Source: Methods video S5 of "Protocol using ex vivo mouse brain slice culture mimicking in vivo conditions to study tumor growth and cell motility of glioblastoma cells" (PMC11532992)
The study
A methods paper. Mouse brains are cut into 400 µm coronal slices and cultured on transwell membranes; fluorescently labelled human glioblastoma cells mixed with extracellular matrix gel are injected into the cortex and followed for up to about 10 days.

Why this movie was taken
It illustrates manual single-cell tracking in ImageJ (MTrackJ plugin). Single panel, green fluorescence; green is the tumour-cell label (GFP in the protocol), and brain tissue can also give background autofluorescence. Six selected cells are marked by coloured circles numbered 1-6; coloured lines join each cell's successive clicked positions. The circles and lines are added by software. The caption does not state the cell line (LN-229 is the protocol's main example), genotype or treatment. The protocol describes a picture every 2 h for 24 h (12 pictures), but this file has 22 frames, so its interval is uncertain. No clock or scale bar is visible; the scale is unknown.

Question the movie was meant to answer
How do individual labelled cells change position over time, and by how much?

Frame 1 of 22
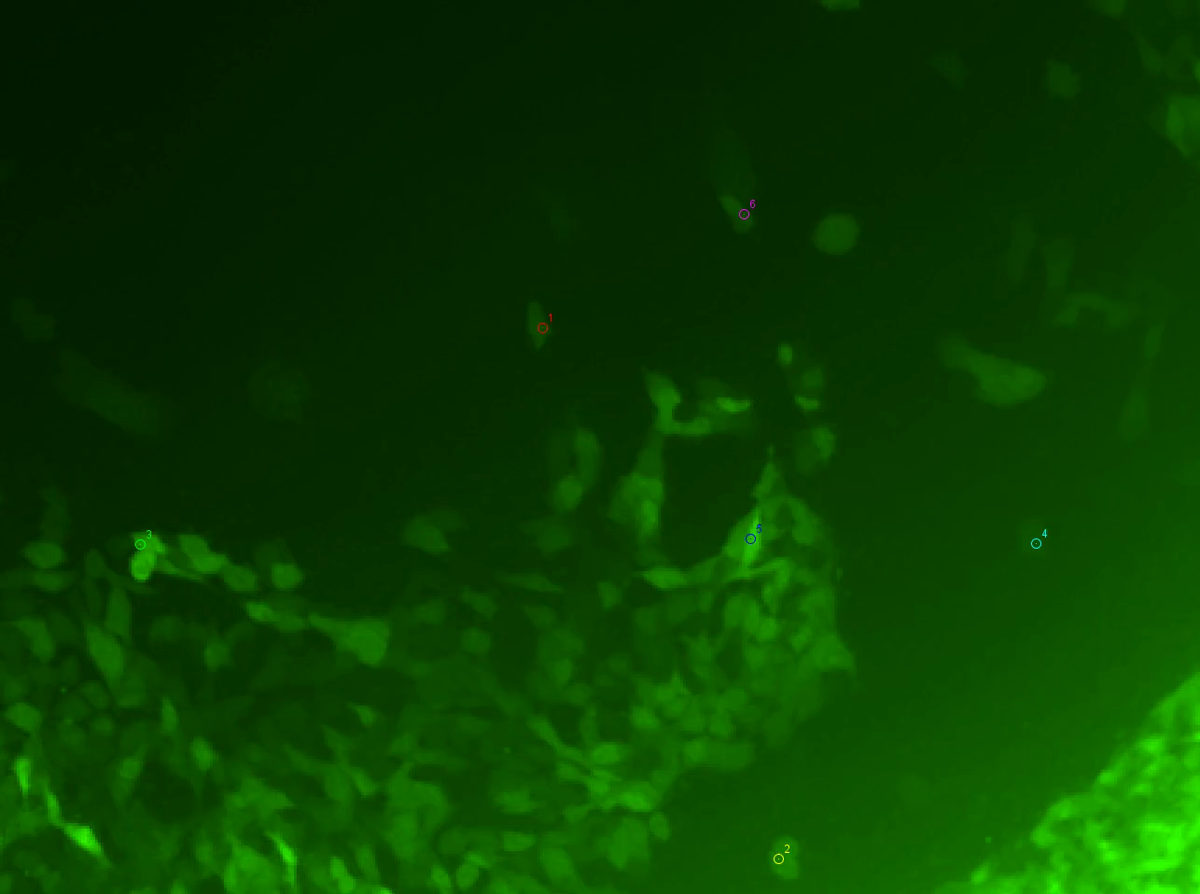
Human glioblastoma cells carrying GFP are growing in a living slice of mouse brain, where they can hold to their neighbours or leave and move off alone. In other work, a migrating glioblastoma cell extends a leading process, grips matrix or brain structures such as vessels and fibres through integrins, then uses actomyosin contraction to pull its bulky nucleus forward, often in bursts. The tracking asks how far individual cells get when surroundings differ.

The population is already uneven. Most cells form a crowded sheet of polygonal and spindle-shaped bodies with a ragged margin, where some cells stretch into tapered strands around a cell-poor pocket. Cells 3 and 5 sit at this margin, in contact with neighbours. Cells 1 and 6 lie apart beyond it, and cells 2 and 4 occupy the gap facing a second, much brighter mass, probably densely packed tumour cells near the injected deposit, although tissue autofluorescence may contribute. Rounded, blurred cells probably lie at other depths, and cell 4 is so faint that its shape cannot be read.

The dark space could be unlabelled brain, gel or bare membrane. Isolated cells may have migrated there or been deposited at injection; a single frame cannot show movement.

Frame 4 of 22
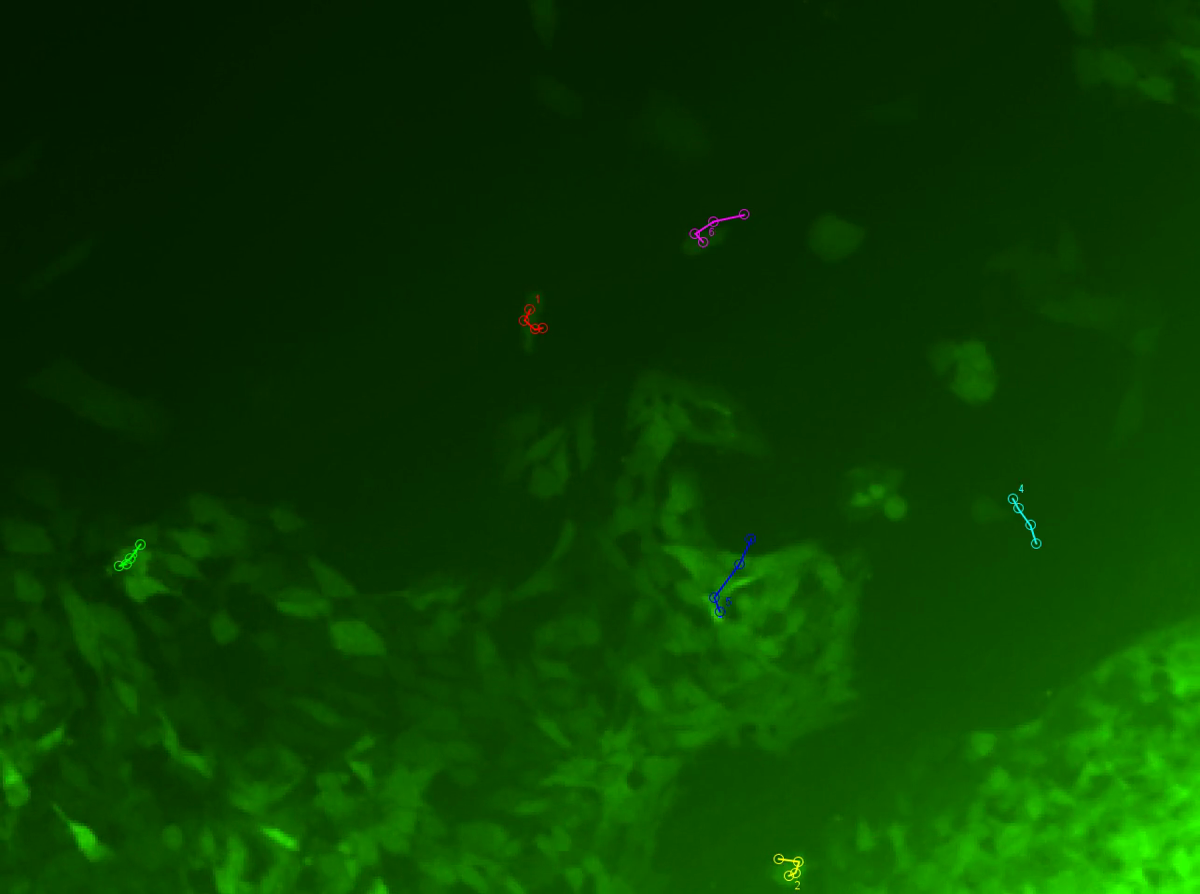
The tumour cells are remodelling collectively while single cells explore. The very bright mass spreads steadily into the gap, its border loosening into individual cell bodies. This supports densely packed GFP tumour cells over tissue autofluorescence. Migration, release from crowding and perhaps proliferation could all drive the advance. The whole field jumps sideways between frames by about a quarter of a cell width, the rounded cell near cell 6 included, then nearly returns; that is too little and too brief to explain the advance.

Across the gap, the ragged sheet rebuilds its contacts. Its pointed margin pulls in and cell 5 makes the longest journey, moving inward among neighbours and then slowing, so it could be crawling or being carried by them. Beside it, separate cells at the tip of the sheet draw together into a small cluster of rounded bodies that moves outward into the gap; these may be weakly attached, dividing or dying.

Cell 1 changes shape with little net movement, as expected if protrusions form and retract, and cell 2 makes a small loop. Cell 6 travels farther; its final turn back matches a field jump. Cell 4 first moves away from the bright mass, then its faint body veers toward the rounded cluster and leaves its marker behind, so its step lengths are uncertain.

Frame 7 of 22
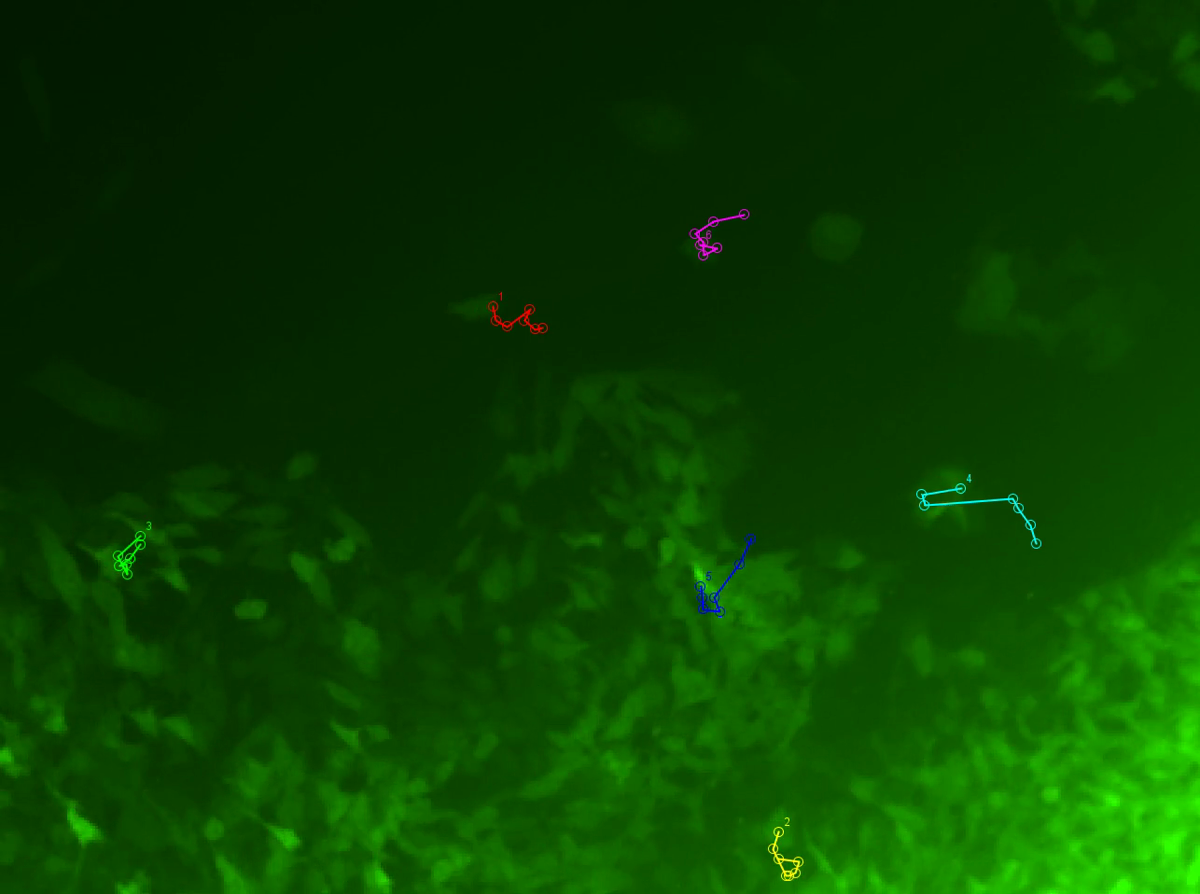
The two tumour cell populations are now closing the gap between them. Spindle-shaped cells fan out from the dense mass and a few lead it singly, while cells at the sheet's once-smooth edge loosen and reach outward, so their nearest margins almost meet. Directed crawling into free space probably drives this, since whole cell bodies change shape and place within a few frames; division may add cells.

The rounded cluster flattens into spread, tapered cells, which weakens my suggestion that they were dying and fits cells re-attaching after detachment or division. Cell 4's track leaps to this cluster in one step and then doubles back. The separate faint body disappears at that step, having already turned toward the cluster, so it may really have joined it; a switch of tracked cell remains possible.

Cell 1 makes its clearest run, about one body length along the sheet's free margin rather than away from it, and ends as an elongated, tapered body. Cell 2 reverses past its starting point, while cells 3, 5 and 6 mostly wander locally. Motility therefore continues in them, with little net displacement over this interval.

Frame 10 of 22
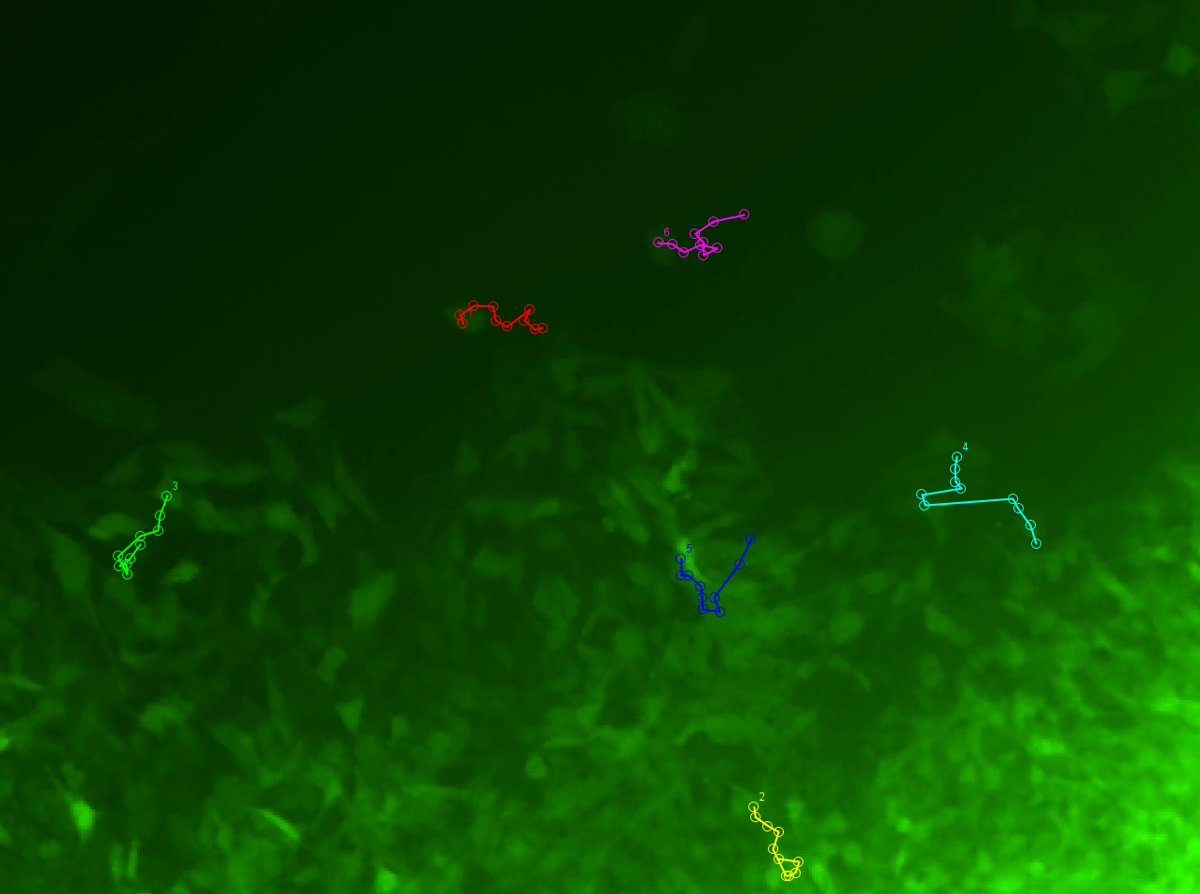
The tumour cells have begun to bridge the gap. Spindle-shaped cells from both the dense mass and the sheet now lie interspersed across its narrowest part, although a darker, cell-poor pocket persists nearer cell 2. The sheet's outer margin also loosens into elongated, more separated bodies. Weaker cell-cell holding and crawling into free space could explain both, with division possibly adding cells.

Cells 3, 5 and 6 switch from local wandering to more persistent runs: cell 3 toward the free margin, cell 5 back toward the outer sheet, and cell 6 sideways through the dark space. Cell 2 continues away from the bright mass. The whole field again jumps briefly and comes back, as the rounded cell near cell 6 shows, but net drift is small and cannot produce these differing directions. Cell 1's body stays almost where it was while its taper shortens into a compact form; its marker moves on mainly because it passes from the tail to the body. Cell 1 has probably retracted a protrusion and stalled.

The cluster at cell 4 dims and blurs, probably by thinning or leaving focus. Its track resumes short outward steps.

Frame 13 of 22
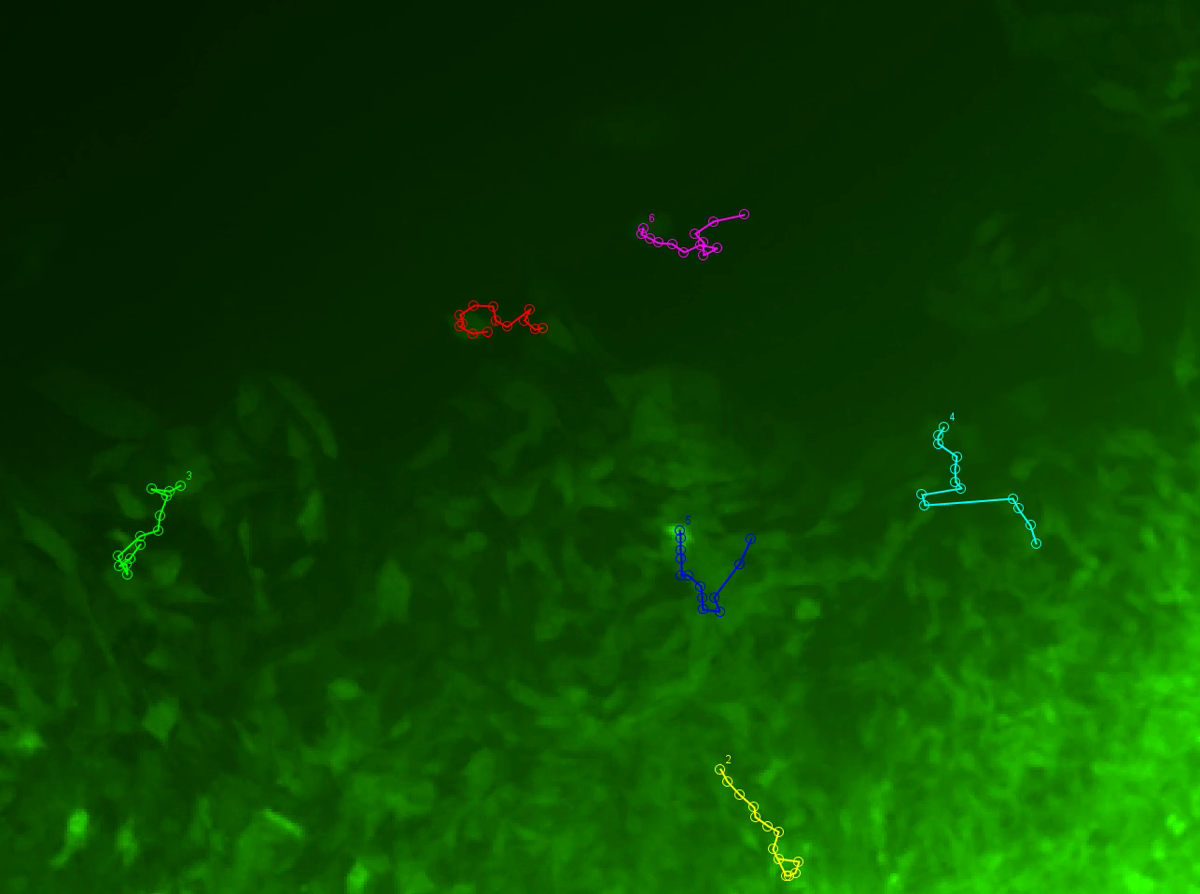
The tumour cells are now linking across the gap by stretching as well as crawling. Below cell 4, cells that were short or rounded give way to a long, thin, kinked strand running back toward the sheet near cell 5. It may be one cell's extended process or several cells aligned end to end. Others from the dense mass elongate into the shrinking cell-poor pocket, and at the sheet's outer margin a slender spindle reaches toward cell 1.

Persistence differs between cells. Cell 2's marker keeps a straight course away from the bright mass, though no distinct body remains beneath it, and cells 4 and 5 advance in short steps toward free space. Cell 3's step sideways and back matches a jump of the whole field, so it shows no change of course and only slow progress. Cell 1 likewise stays put as a compact body, and its looping track is mostly the same jump plus where the marker was placed. Cell 6 slows.

The rounded cell near cell 6, which had been slowly dimming, vanishes completely between two consecutive frames. A loss that sudden fits detachment or lysis better than gradual defocus, though a focal change cannot be excluded.

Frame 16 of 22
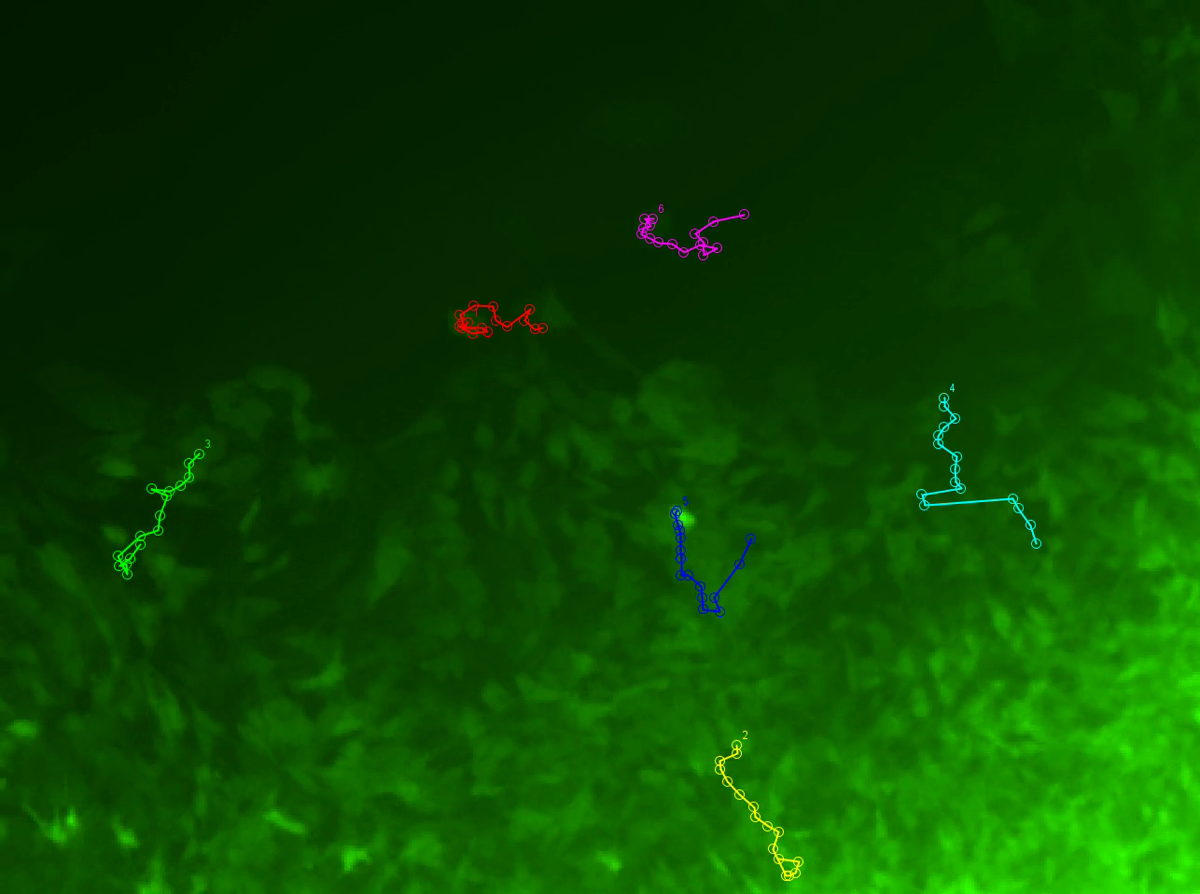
The gap is now being filled by many tumour cells rather than held by one stable bridge. The kinked strand below cell 4 loses its continuity, and separate spindle-shaped bodies occupy its place and much of the cell-poor pocket. That favours a transient alignment of several cells over one long process, although a single cell retracting would look similar. The bright mass keeps advancing, probably by crawling.

Division may contribute too. Deep in the sheet, one bright elongated cell rounds into a near-perfect sphere and one frame later becomes two adjoining lobes with thin processes. This is what mitotic rounding followed by cytokinesis would give, although interphase cells also round up when they loosen their adhesion (PMC10165398), and without a nuclear label early death remains possible.

At the outer margin, the slender spindle near cell 1 now has a broad front and a thin tail back to the sheet, as in a polarised migrating cell. Another cell or chain near cell 3 bends into an arch.

Cell 3 resumes a run toward free space and cells 4 and 5 continue in short steps. Cell 2's marker steps sideways against a jump of the field and over no distinct body, so it may have switched cells. Cells 1 and 6 stay in place, since their small shuffles largely follow the field.

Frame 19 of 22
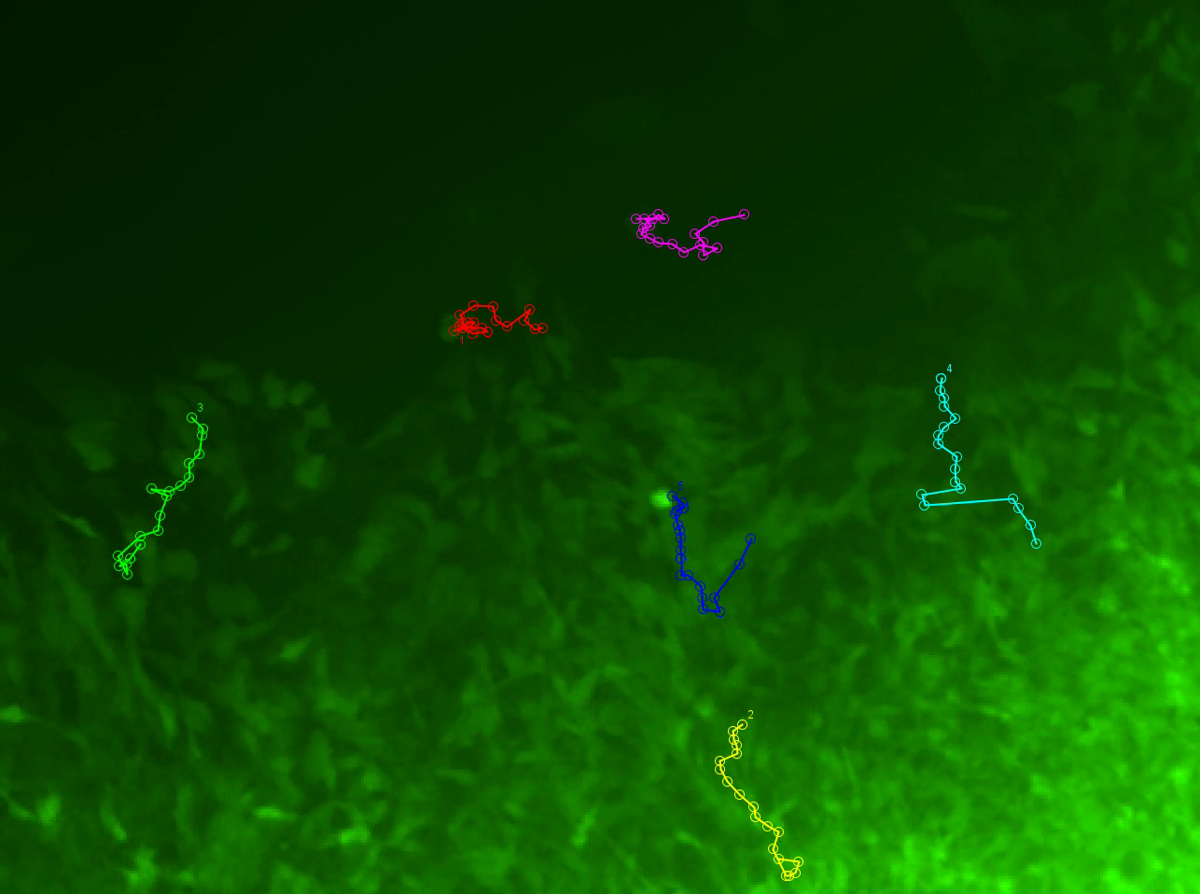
The dense tumour mass now pushes its front outward along the free margin as well as into the former gap. Spindle-shaped cells crowd the ground cell 4 crossed, and faint spread bodies become clearer in the dark space beyond it. Crawling away from crowding probably drives this, and division could add cells: the two-lobed cell deep in the sheet appears as two compact bodies side by side in one frame, then overlaps into one outline again, so its separation is not settled.

The arch near cell 3 resolves into several compact bodies, which fits a transient chain of cells better than one bent cell, as with the kinked strand. The broad-fronted spindle near cell 1 loses its tail and becomes a short body back nearer the sheet, so its polarised form did not persist.

Cell 3 continues outward over faint, overlapping bodies, and the start of its turn at the margin coincides with another jump of the whole field. Cells 2 and 4 advance in short steps. Cell 5 slows, and the bright compact body at its marker is probably cell 5 itself: most of its sideways slip matches the field jump. Cells 1 and 6 show no clear travel, and cell 6 is nearly too faint to see.

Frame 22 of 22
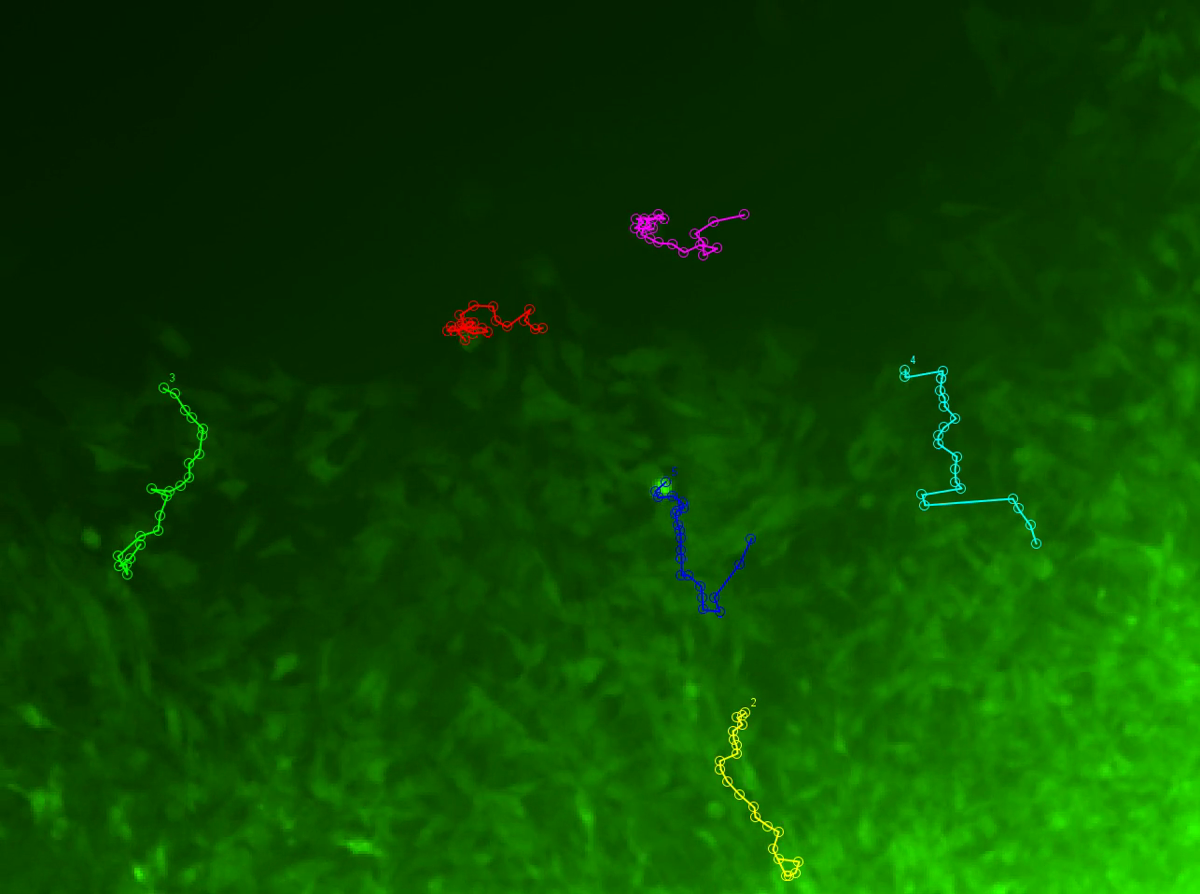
By the end, the tumour cells have turned the former gap into a nearly continuous, crowded layer, and its outer margin still loosens into spread cells. The very bright mass no longer extends: its brightest area stops growing and shrinks slightly, which suggests that its outward push has paused or that its cells are spreading and thinning. Near cell 3, the compact bodies flatten around small cell-poor openings and a faint body lies just beyond the edge, consistent with re-spreading and continued crawling into free space. Deep in the sheet, the cell that had rounded up and become two-lobed now shows separate bodies again, which strengthens division as the explanation.

Cell 3's marker keeps going outward, now with a real change of direction along the margin, whereas cell 2 nearly stalls. Cells 1 and 6 stay roughly in place; most of their small steps follow the field, and cell 6's body is almost invisible. Cell 4's track jumps sideways and then stops, which could be a switch of cell. Cell 5's marker settles on the bright compact body.

Overall, cells 3 and 2 finish almost equally far from their starts, while cells 1, 5 and 6 finish about half to two-thirds as far. Persistence of direction, as well as motility, therefore separates these tracks; without a scale or clock, speeds remain unknown.

